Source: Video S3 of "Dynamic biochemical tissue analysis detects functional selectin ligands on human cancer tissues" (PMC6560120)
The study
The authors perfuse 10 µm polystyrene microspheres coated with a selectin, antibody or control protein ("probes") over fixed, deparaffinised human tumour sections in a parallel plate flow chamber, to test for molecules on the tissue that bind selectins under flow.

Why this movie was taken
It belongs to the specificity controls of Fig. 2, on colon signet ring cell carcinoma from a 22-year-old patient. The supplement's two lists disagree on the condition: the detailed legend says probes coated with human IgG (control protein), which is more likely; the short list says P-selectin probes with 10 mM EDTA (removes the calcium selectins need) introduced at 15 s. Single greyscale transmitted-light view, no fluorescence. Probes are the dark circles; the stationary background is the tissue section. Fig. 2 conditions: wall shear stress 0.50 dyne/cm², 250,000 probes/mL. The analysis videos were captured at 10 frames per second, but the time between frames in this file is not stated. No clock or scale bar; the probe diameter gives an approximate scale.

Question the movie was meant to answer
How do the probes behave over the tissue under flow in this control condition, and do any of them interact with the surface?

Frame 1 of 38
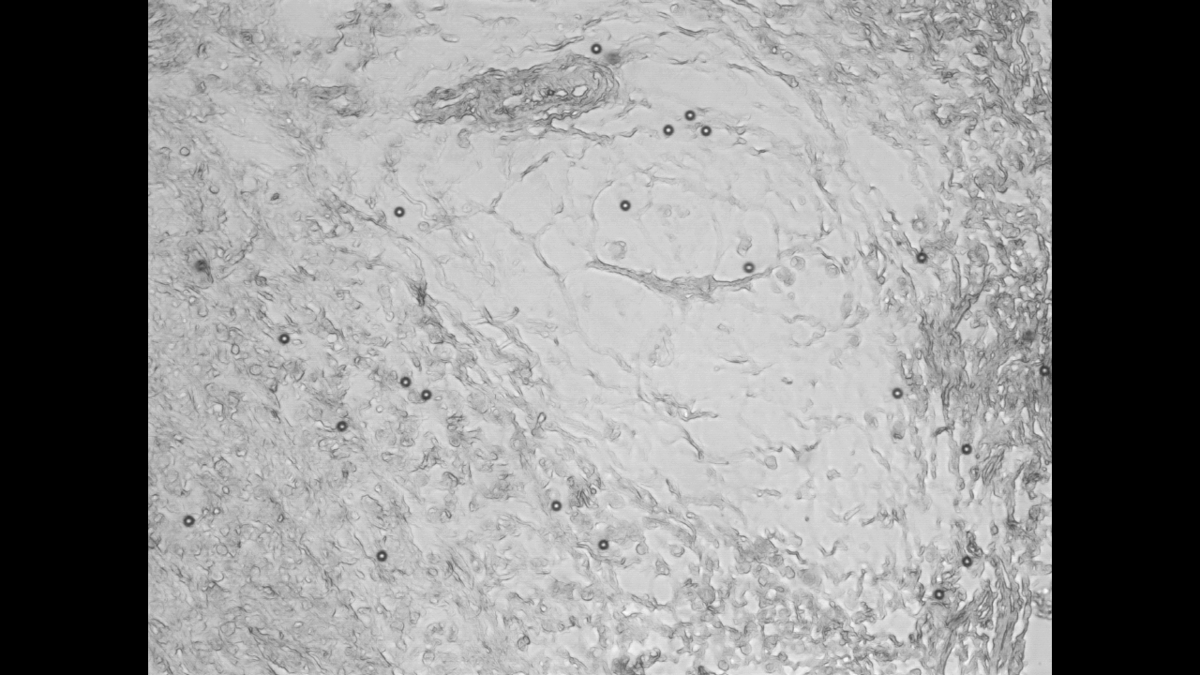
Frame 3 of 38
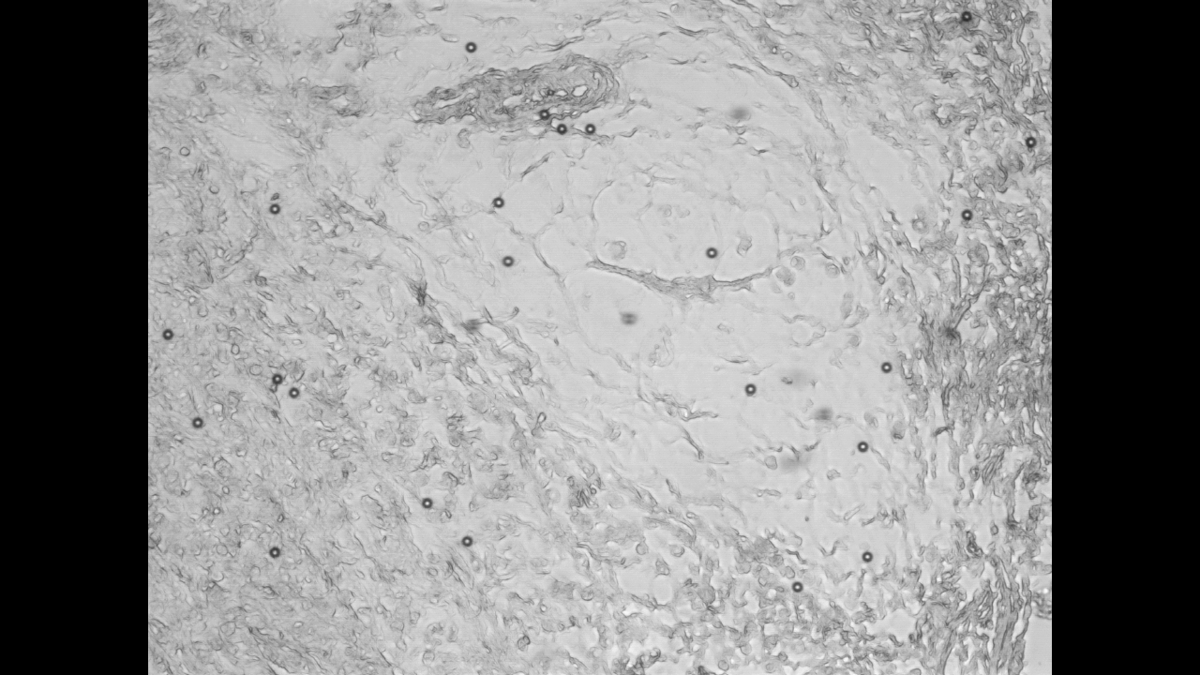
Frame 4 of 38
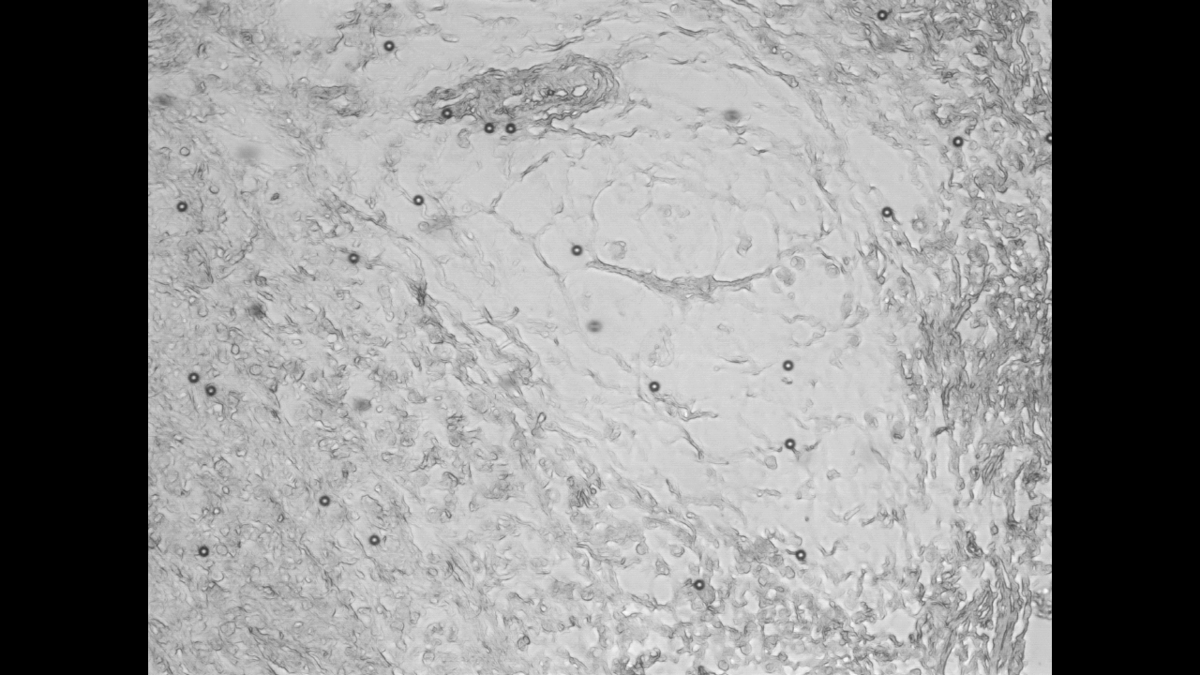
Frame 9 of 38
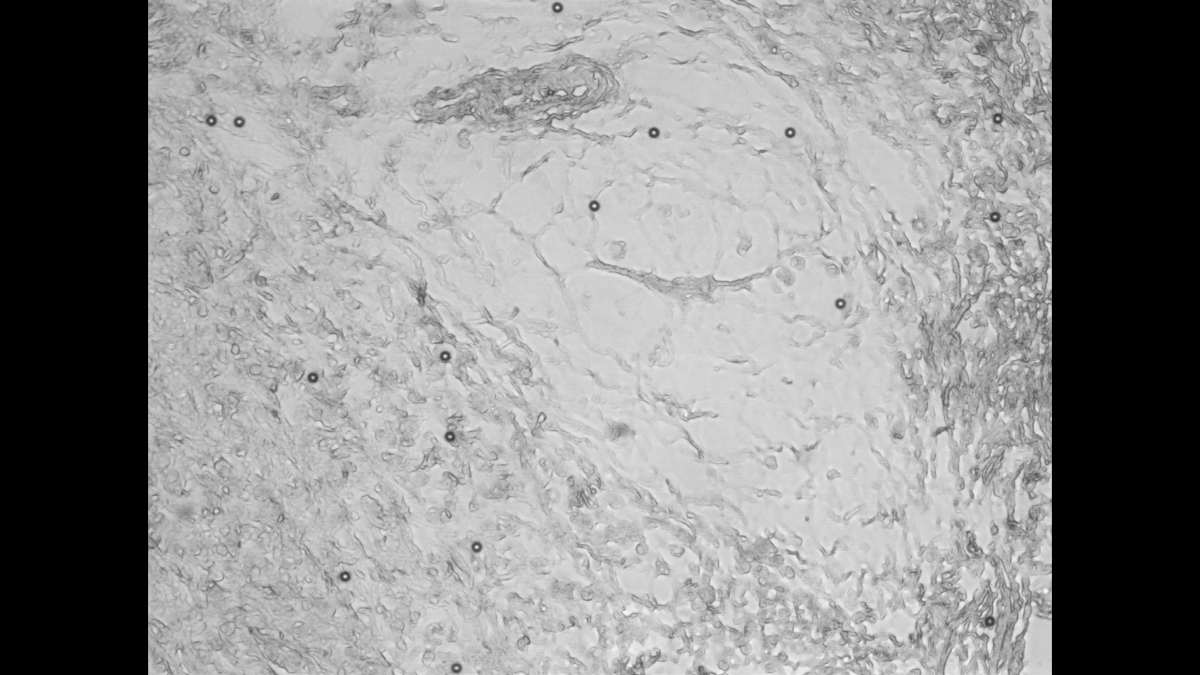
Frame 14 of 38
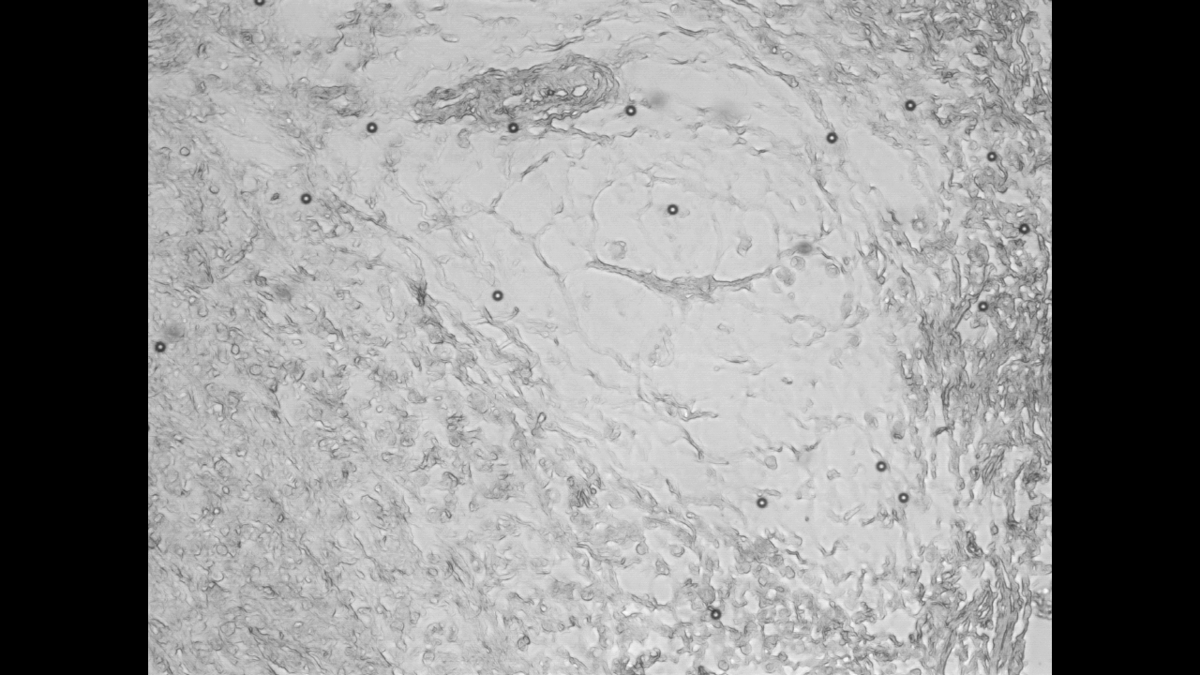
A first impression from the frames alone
Same-lane probe pairs close to near contact, then separate without passing, and the faster role moves from follower to leader. The notes left open whether one close pair passed or separated. Tracked across the sheets, all three converging same-lane pairs trace a V in spacing. In the lower pale pair the gap falls from about 4 diameters to about 1, then grows steadily to more than 8. Before contact the follower makes about 8 diameters per full step against the leader's 6.5; afterwards the front probe has the higher speed. In the mucin-region pair the gap goes about 3.7, 1, then 4, and the front probe keeps the same small sideways offset throughout, which indicates that order was kept. In the vessel pair the follower starts faster and ends slower than its leader; a pass would need an implausible sudden halving of one speed. A laterally offset pair (frames 29-31, about one diameter apart sideways) passes freely with both speeds unchanged, which serves as an internal contrast. Known theory of spheres in wall-bounded shear predicts such swapping trajectories, where the pair exchanges heights. Inference: near-wall collisions may push one probe down toward the tissue and lift the other, so probe-probe encounters could change surface contact independently of ligand. Labelling of identical probes at closest approach remains the main uncertainty.

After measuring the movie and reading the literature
Some flowing beads swap speeds instead of passing
In two of the three bead pairs named by the first reader, a faster bead caught a slower one in the same lane above a tumour section, came within about 1.5 bead widths, and then fell behind while the front bead became the faster, as known fluid mechanics of spheres near a wall would predict.

In two of three named pairs, and in one other movie of five opened, a faster probe approached a slower one, kept its place behind it, and then became the slower of the two. The height exchange proposed as the cause is untested: heights cannot be read from this file, and it is sampled too coarsely to see the closest approach.

Beads drifting just above tissue travel at speeds set by their height, so a slightly higher bead catches a lower one. I tracked all sharp probes after correcting a timing quirk in which every fifth interval is half length. In the lower pair, spacing falls from about 50 px to 16 px, 1.4 probe diameters, then grows to 112 px; the leader goes from about 85 to 97 px per step and the follower from 100 to 80. In the mucin-region pair, spacing goes 48, 14, 53 px with a sideways offset near -6 px in all nine frames, so a simple pass is ruled out. Its exchange is lopsided: the follower loses 19, the leader gains 5. The vessel pair closes at only 5 px per step, and solitary probes slow at the same place, so I do not count it.

Tissue relief alone is a poor explanation. Among tracks that never met, aligned on tissue position, none of 181 same-lane closing windows reversed this way, though windows overlap. In S6, one same-lane pair and one offset pair repeat the pattern, but chance reversal there is higher, 48 of 1,748 under a looser test.

Several results went the other way. S6 pair 20/23 closed slowly and passed at 8-12 px offset. S6 108/109 and S15 53/63 stayed close without a clear exchange. One main-movie probe sped up from 62 to about 91 with no close sharp partner. Fast closings passed in five cases, mostly with growing sideways offset, so closing speed matters as well as lane; the reader's contrast pair differed in both.

I infer a height difference near one micrometre, too little for one bead to ride over another. Swapping of spheres near a wall, known to me from memory, fits best; a plain contact push remains possible. Binding is not needed, since neither pair pauses.

The source's Fig. 2 and supplement show adhesion counts only, and the passages read use such probes only as a velocity reference. My searches found no matching report, and I opened no other paper. This is a probable example of established physics, of modest interest; that swaps alter tissue contact is unshown.

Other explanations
1. Follower passed its leader unseen. For C it would need the two probes to trade lateral positions exactly, under 3%; for B a one-step jump to 112 and 68 px, about 7%.
2. Tissue relief or settling changes each probe separately. Lone fast probes slow by 6.5 on average (SD 5.9, extreme -16.7), less than the followers' peak changes of -21.3 and -20.1, but enough for part of C's follower loss. B's leader gain (+12.8) only equals the lone-probe 97.5th percentile (12.6), and lone probe 46 gained more. Joint reversal in 0 of 181 same-lane windows argues against. About 10%; preferred for pair A. In S6 a looser test (closing >=6, separating >=4) reversed in 48 of 1,748 in-lane windows and 1,804 of 33,864 overall, so each S6 case alone is weak.
3. Contact or near-contact push without height exchange. Not separable from swapping at this frame rate; a sideways push alone would change the lateral offset, which stayed constant in B and C. About 20%.
4. Ligand adhesion. In the tracked pairs B and C no partner pauses or falls below 69 px per step, near the movie median of 72. Under 3%.
5. Frame timing. The half intervals are real, affect both probes equally and were corrected; they cannot reverse relative speed.

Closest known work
The only paper opened is the source, PMC6560120: same movie, but adhesion counts only. No independent closest paper was opened, and the tool budget is spent. Seen as search openings only: PMC3281875, near-wall flow around adherent cells and cell-cell interactions in a side-view chamber; PMC6959371, simulated near-wall particle adhesion; PMC10300678, pair encounters of model swimmers near walls. From memory, not found and not read: Zurita-Gotor, Blawzdziewicz and Wajnryb 2007, 'Swapping trajectories', predicting that spheres in wall-bounded shear exchange cross-stream positions. Same: small offset, order kept, faster role transferred. Left as new, at most: examples with protein-coated probes over rough tissue; the mechanism is not new.

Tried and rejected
Pair A as a third instance: closing too slow, lone probes slow there too. First tracker without half intervals broke tracks, corrected in a check. Probe darkness and centre brightness as a height readout: no consistent trend. S6 first failed to track because intervals alternate 1 and 2 units and flow is tilted; corrected in checks. S2 pair 21/26 is a V, but three or four probes interact; S2 pair 3/9 began already close. S6 97/103 is a weaker offset V. S6 108/109 and S15 53/63 show no clear role change. S6 20/23 passed despite slow closing. S5 was not tracked.

